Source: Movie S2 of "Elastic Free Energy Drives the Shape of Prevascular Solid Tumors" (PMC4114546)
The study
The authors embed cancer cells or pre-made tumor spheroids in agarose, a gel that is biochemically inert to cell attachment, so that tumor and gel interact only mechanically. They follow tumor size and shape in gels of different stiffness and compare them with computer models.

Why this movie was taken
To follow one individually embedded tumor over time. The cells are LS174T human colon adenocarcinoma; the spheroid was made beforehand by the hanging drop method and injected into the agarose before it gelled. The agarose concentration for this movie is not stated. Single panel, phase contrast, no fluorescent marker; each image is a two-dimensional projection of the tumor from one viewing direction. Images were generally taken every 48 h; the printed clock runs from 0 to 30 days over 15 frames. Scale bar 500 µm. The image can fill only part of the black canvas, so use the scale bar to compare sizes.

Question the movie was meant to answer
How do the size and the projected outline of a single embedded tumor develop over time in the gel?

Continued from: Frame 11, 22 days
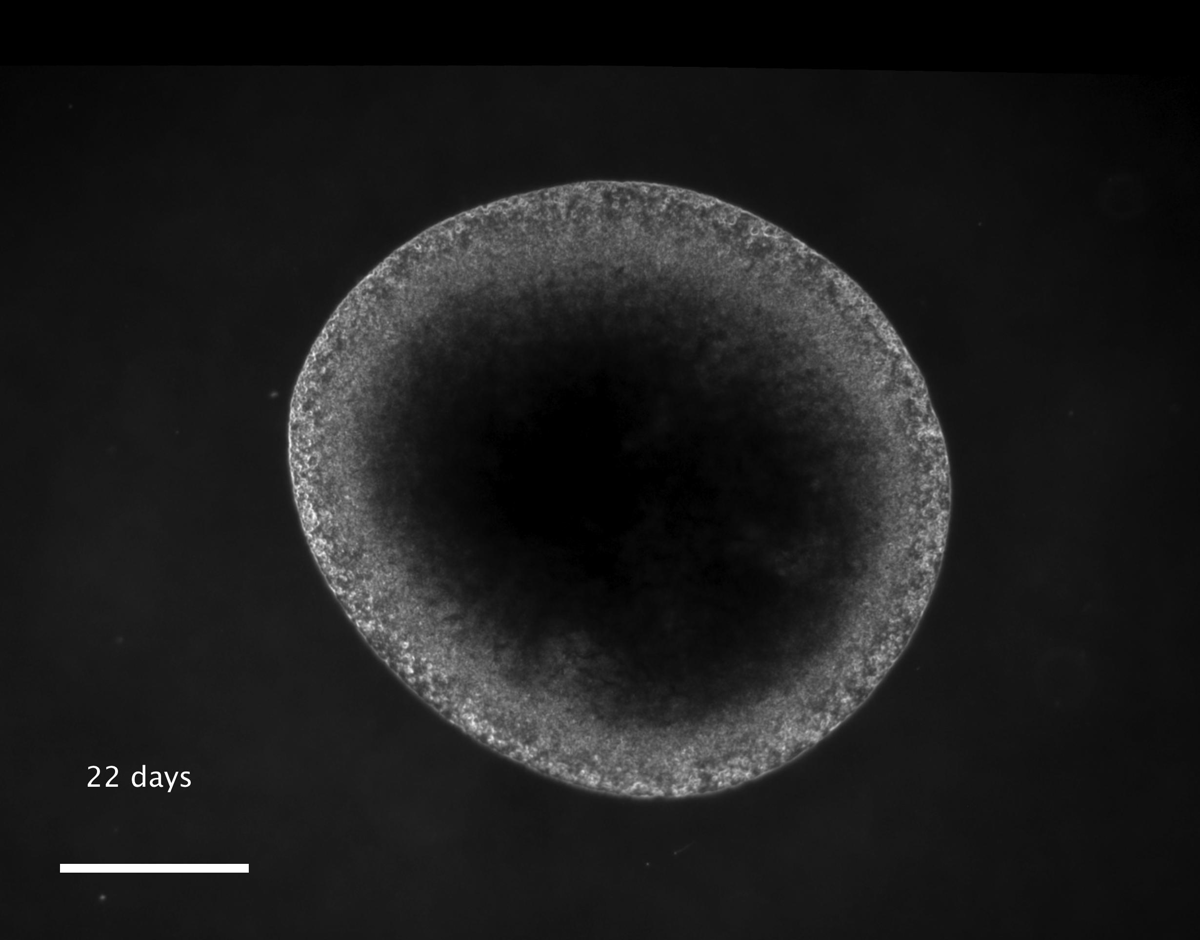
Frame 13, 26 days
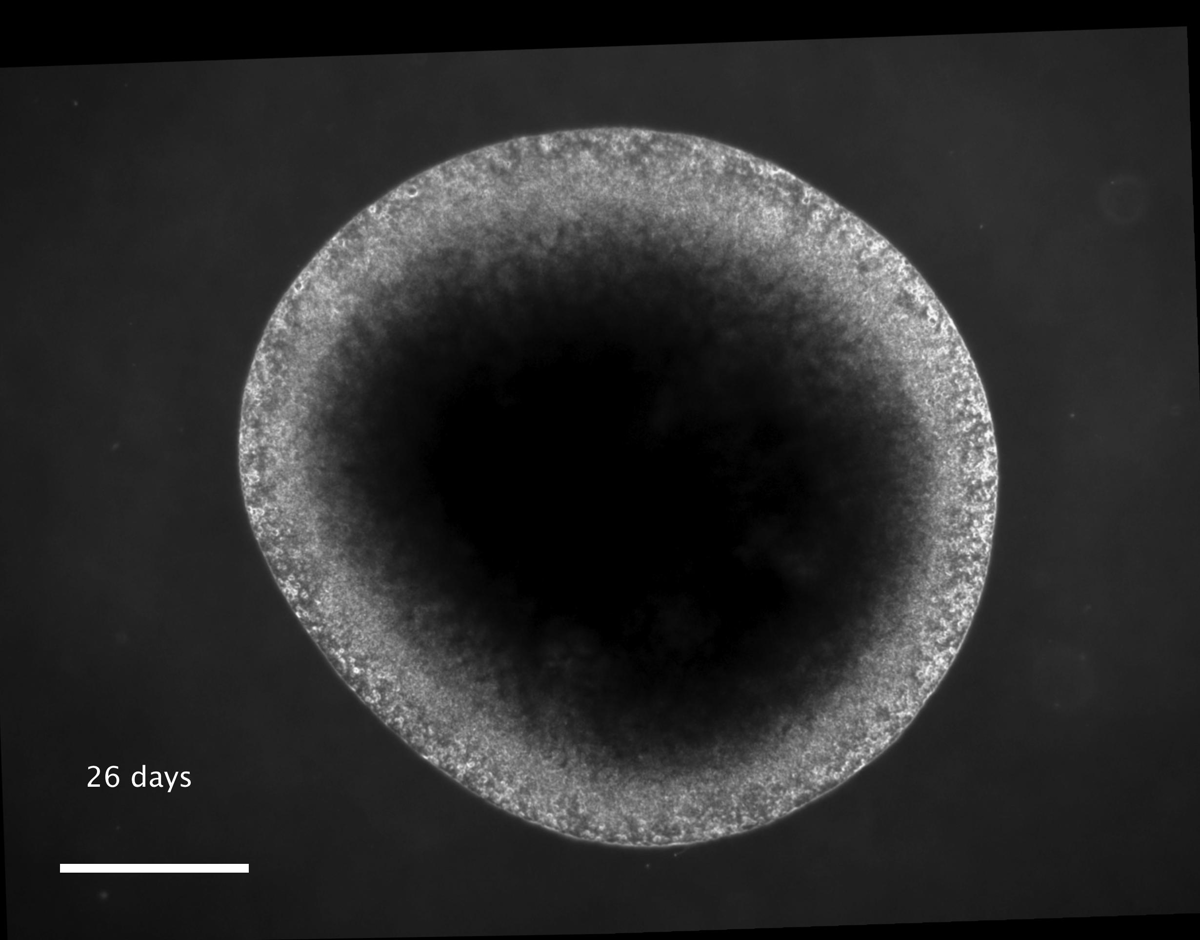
The tumor keeps advancing as one cohesive front, widening to about 2,010 by 1,910 µm. Mean diameter gains roughly 70 and then 60 µm per day, too small a difference to call slowing, although projected area rose by about a third.

Two more specks strengthen the crack interpretation. They lay about 165 and 135 µm beyond the edge at day 22 and now lie only about 45 and 20 µm away, having shifted by 6 µm at most. The speck beside the tumor at day 22 now falls within the projected outline. Tissue sliding into an opening crack could explain this. Gel compacting by expelling water fits less well, since gel at the front would still have to move with it. Specks at another depth remain possible.

Advance is slightly uneven. The flattest flank moved about 110 µm, against about 140 µm opposite, possibly because local gel resistance differs; elongation has not increased.

The dark center spans roughly 1,600 by 1,400 µm, inside a rim still about 200–250 µm deep. The steady rim again fits growth fed by an oxygenated shell, with thickness remaining an alternative.

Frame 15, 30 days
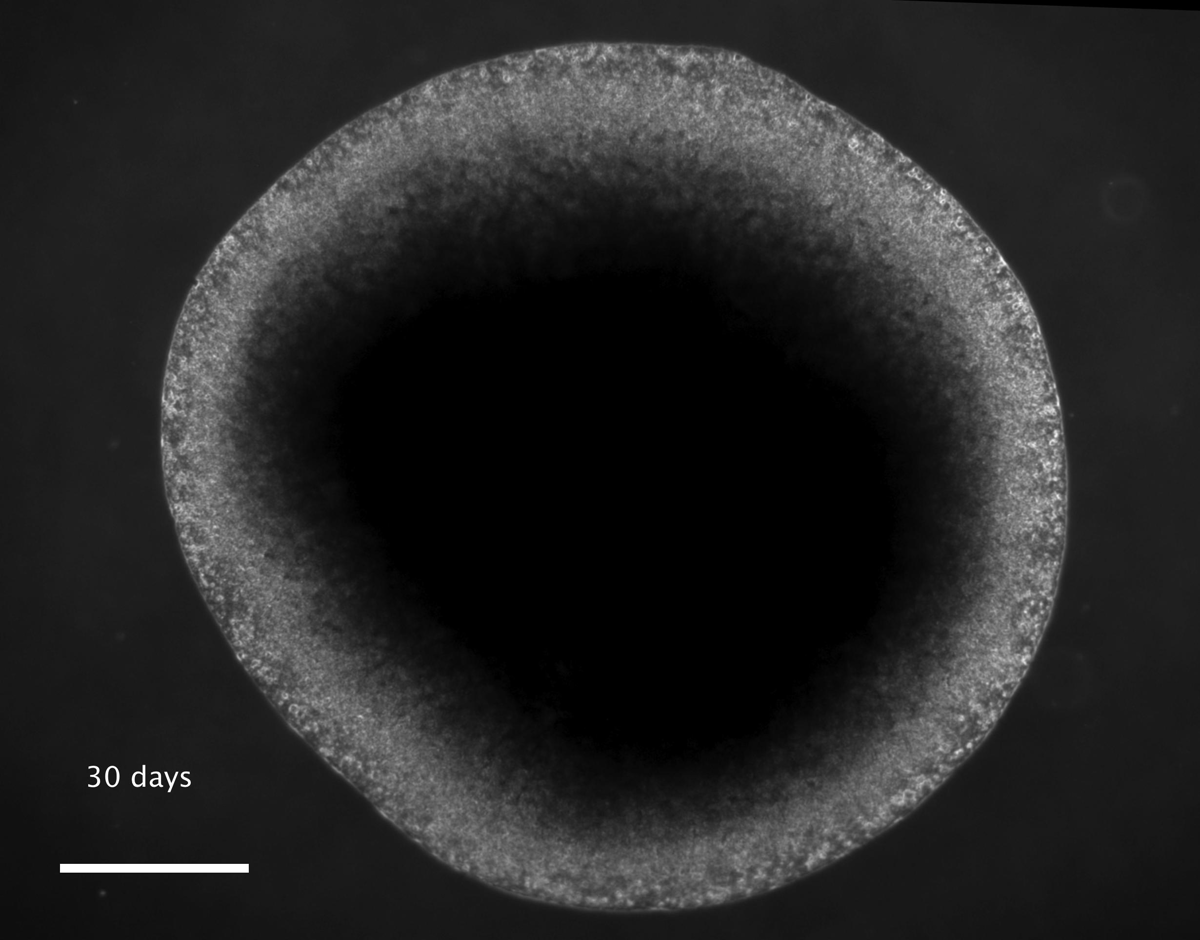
The tumor shows no sign of reaching a size limit, and its spread may even be quickening. It reaches about 2,400 by 2,300 µm; mean diameter gains roughly 70 µm per day to day 28, then about 125. Distant gel specks keep their spacing, so the step is not a change of scale. A gel crack widening faster than cells divide could add such a step, letting tissue spread and flatten. Growth may not have sped up, because depth is unseen and the sampling interval may not be exactly 48 h.

Specks again support in-plane splitting. The ones 20–45 µm beyond the edge at day 26 are no longer visible and their positions lie within the outline. Another, about 200 µm off a flank at day 26, is now only about 20 µm away and has moved 3 µm or less. Specks at another depth remain possible.

Most flanks advance 160–220 µm, and a small blunt shoulder with a shallow dent beside it has appeared close to where the front advanced fastest, probably where gel yielded locally. The flat flank persists, yet the outline is nearly round overall, with a ratio near 1.1, and no cells visibly escape.

The dark center has grown to roughly 1,950 by 1,700 µm inside a rim of 200–300 µm, still compatible with a starved core or simple thickness.

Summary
LS174T cells divide inside agarose they can neither grip nor digest, so the tumor gains space only by deforming or splitting the gel. From day 0 to 2 the loose aggregate, about 150 µm across, consolidated. By day 6 a smooth-edged body had bulged from one side of a narrow stub, probably where the gel was weak. By day 10 expansion on all sides had hidden the stub, and by day 14 its notch was gone. The body's mean diameter then grew roughly linearly, by about 70–90 µm per day averaged over eight-day spans, reaching about 2,350 µm at day 30. No cells visibly left the edge, consistent with cohesive, collective advance. A dark center appeared around day 10 and widened inside a paler rim of about 150–300 µm. This fits growth fed by an oxygenated outer shell, but thick tissue would also look dark. Gel specks in the front's path barely moved before it reached them, so the tumor was probably widening along a crack.

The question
The movie answers this clearly for projected size and outline, and not for three-dimensional shape. Diameter increased about 16-fold over 30 days with no plateau. Projected area rose little to day 2, then about sixfold by day 6, 2-fold by day 8 and 1.8-fold by day 10; afterwards it grew proportionally more slowly while diameter rose almost linearly (days 14, 22 and 30). The outline went from irregular (day 0) to stubbed (day 6) to a smooth oval with a ratio near 1.15 (day 14), then nearly round, near 1.1, with a flat flank and small shoulder (day 30). Strong elongation never appeared in this view, but a flattened body seen face-on would also look round: another tumor of this study, shown in 3D, is round from one side and only about half as thick from another. One tumor, without stated stiffness or a free control, cannot show the gel's effect.

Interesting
1. The front approached, and often passed, the projected positions of specks that stayed put to within about 10 µm (days 6–30). Tissue may be sliding into a crack rather than pushing gel radially; elsewhere, tumor spheroids in cracked agarose became flattened (PMC2645686). Confidence is moderate, because the specks may lie at another depth and the early ones blurred. Beads throughout the gel, tracked in 3D with side views, would test this.

2. Early growth escaped on one side through a neck (day 6). A local gel defect may set the initial direction, and later growth erases it. I am confident of the escape and less sure of its cause. Imaging every few hours with labeled agarose, and comparing injected tumors with ones grown from single embedded cells, would test it.

3. The paler rim stayed narrow while the dark center grew, and a granular outer band appeared by day 18. The center may be hypoxic or necrotic, and the band may hold rounded, loosely packed or mucin-rich cells. Confidence is low to moderate, since thickness and illumination contribute. Sections stained for EdU, pimonidazole, cleaved caspase-3, E-cadherin and mucin would distinguish these.

